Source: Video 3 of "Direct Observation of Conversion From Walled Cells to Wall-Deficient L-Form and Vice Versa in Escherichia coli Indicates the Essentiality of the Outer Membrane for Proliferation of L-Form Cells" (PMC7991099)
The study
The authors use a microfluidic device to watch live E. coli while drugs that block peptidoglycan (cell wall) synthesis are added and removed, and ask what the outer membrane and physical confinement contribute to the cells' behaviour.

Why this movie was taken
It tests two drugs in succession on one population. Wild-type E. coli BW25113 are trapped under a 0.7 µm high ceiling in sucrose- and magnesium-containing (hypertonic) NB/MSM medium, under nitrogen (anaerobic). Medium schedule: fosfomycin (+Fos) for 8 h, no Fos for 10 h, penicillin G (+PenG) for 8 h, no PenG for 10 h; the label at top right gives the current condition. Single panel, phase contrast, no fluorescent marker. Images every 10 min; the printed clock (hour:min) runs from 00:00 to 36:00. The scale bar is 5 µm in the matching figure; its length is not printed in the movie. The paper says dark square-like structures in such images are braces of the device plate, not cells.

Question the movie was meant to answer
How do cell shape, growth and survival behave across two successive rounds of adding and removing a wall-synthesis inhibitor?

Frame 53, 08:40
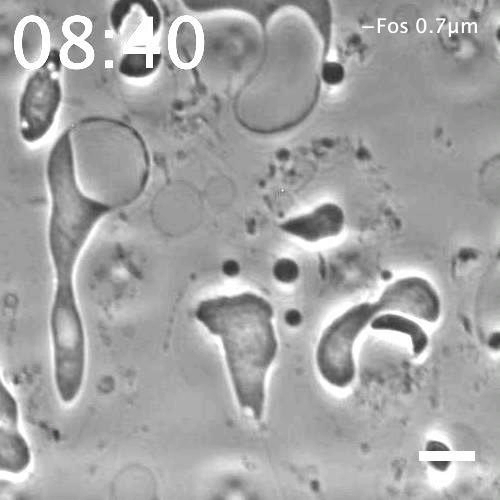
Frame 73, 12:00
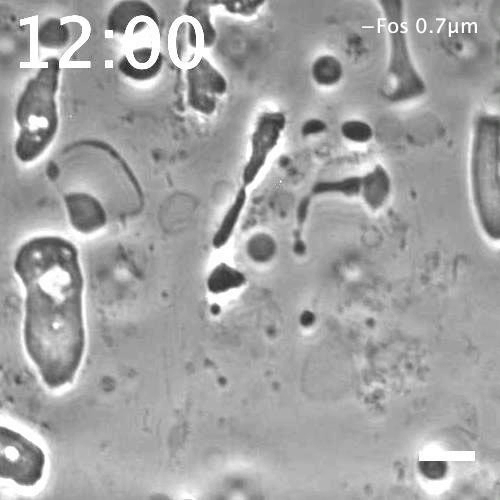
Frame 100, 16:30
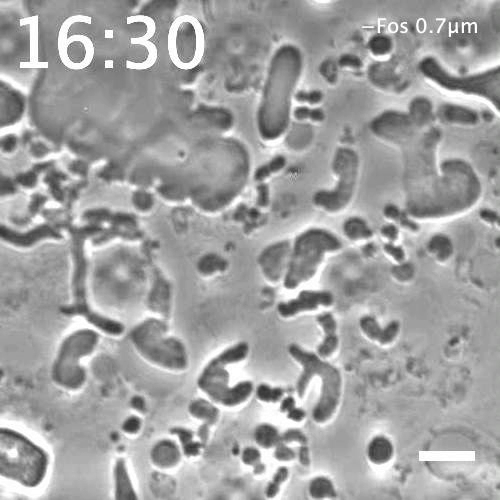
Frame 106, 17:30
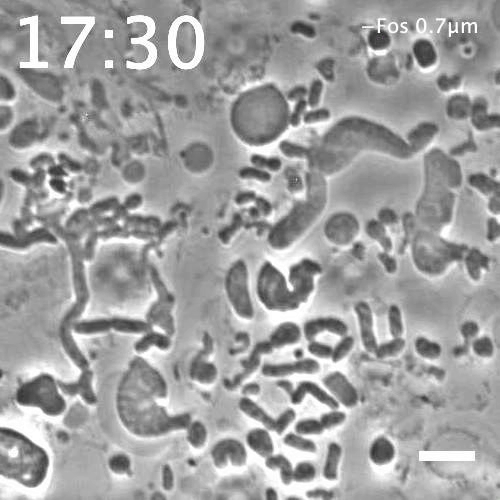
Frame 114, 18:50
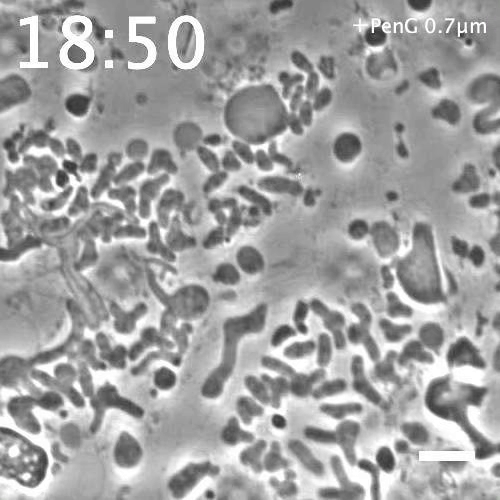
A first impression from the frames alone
Clear scission begins within an hour of each medium switch, possibly before the wall can recover. Frames: clear division was not recorded during about eight hours in either drug. Fos is off by 08:10, a dome has collapsed by 08:30 and necks are cut by 09:00. PenG is off by 26:10 and a long neck has beaded by 26:30. Rods appear only hours later. Inference: the exchange itself (flow, pressure or a small osmotic step) may rupture outer membranes and shear wall-poor bodies, so that early fragmentation is partly mechanical. A quick biochemical effect of drug removal is the alternative, more plausible for PenG than for covalently acting Fos. Necks were already stretching before both switches, so coincidence is also possible.

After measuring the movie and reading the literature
Wall-less cells split before drug removal too
Wall-less E. coli do break apart within an hour of each drug removal, but cells were also seen splitting while penicillin was present and one burst apart while fosfomycin was present, so a medium switch is not needed for it.

The claim needs a sham exchange, drug medium to identical drug medium with fast imaging, and none exists in these files. What can be tested is whether division is absent before each switch and whether other exchanges disturb cells.

The post-switch events are real. A domed cell collapses by 08:30 and a neck is cut by 09:00 after fosfomycin removal; a long cell beads by 26:30 after penicillin removal.

Division is not absent before. In shuffled scoring of 58 candidates, five clear scissions and one probable were found, and all six fell in penicillin, 1.5 to 5 hours before its removal. Under fosfomycin the evidence is thinner: one dome burst at 07:10-07:20 whose body separated into pieces. I did not confirm a clean neck cut in fosfomycin in this movie. Movie 1 shows a long cell splitting in constant penicillin with no switch at all, and Movie 2 shows the same in penicillin.

A rise after the switches is not excluded. My unblinded recount gave 5 events in the two hours before the two switches and 8 after (chance 0.29), or 2 and 6 in one-hour windows (chance 0.14). The detector missed both named post-switch events, so its silence there means little. One fosfomycin neck had begun to narrow before the switch, from about 22 to 17 pixels in an hour, but thinned faster afterwards, to 11 in 40 minutes.

Other exchanges are mixed. Movie 2 shows no jolt in six panels and Movie 6 none when magnesium is changed with penicillin kept. In ΔompA cells at 0.7 µm the first post-switch frame shows an abrupt rearrangement, and a cell splits 40-50 minutes later. That is one case.

The source paper already says that L-forms divide at random positions in drug; its Figure 2D catches no scission. The same group later found 23.0% of fosfomycin L-forms dividing at near-zero flow against 9.9% with flow (PMC11589767), and L-form division by deformation and spontaneous scission is established (PMC4244569).

The best reading is ordinary L-form division and membrane collapse that run across both switches. A switch is shown to be unnecessary in penicillin, and unnecessary for one collapse in fosfomycin. Whether an exchange adds to it, and by what mechanism, is untested.

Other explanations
(1) Exchange shock (flow, pressure or osmotic step) adds to scission: about 10%. For: the recount leans that way; in ΔompA 0.7 µm correlation falls to 0.24 in the first post-switch frame and a cell splits at 12:40-12:50. Against: no jolt at Fos removal, in Movie 2 or in Movie 6 when Mg2+ is changed with PenG kept. Untested: flow and pressure were not logged.
(2) Steady shear from continuous flow: may act, but not needed; 23.0% (50/217) of Fos L-forms divided at near-zero flow versus 9.9% (17/141) with flow.
(3) Quick biochemical effect of drug removal: about 10%, more plausible for PenG, where buds appear by 27:40-28:00, earlier than the roughly 6 h the paper gives for rods. Not separable from (1) here.
(4) Imaging artefact: unlikely; contrast is steady. Flow carries cells through the field, so some gains and losses are traffic.

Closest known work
PMC11589767 (opened, passages read) is nearest: same device type, raises flow shear (about 2.5 µL/h) as a cause of L-form division and finds division at 0.1-0.3 µL/h. Left untested there, in the passages read: the moment of exchange. PMC4244569 (opened, passages): L-forms including E. coli proliferate by deformation and spontaneous scission. PMC7991099 (source, opened): division in drug, reversion after removal. PMC7434903 and PMC5123018 were seen only as search results.

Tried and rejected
Dark-object counts (no step at either removal, but mixed with traffic and debris). Raw detector rates per hour (mostly false flags, and both known post-switch events missed). Correlation as a jolt sensor: detects dome collapse and the ΔompA shift, not gentle necking. Movie 2 Fos around 12:00 could not be scored because frames lose focus. Tiles showing bud release or lysis were not counted as two-piece scission.

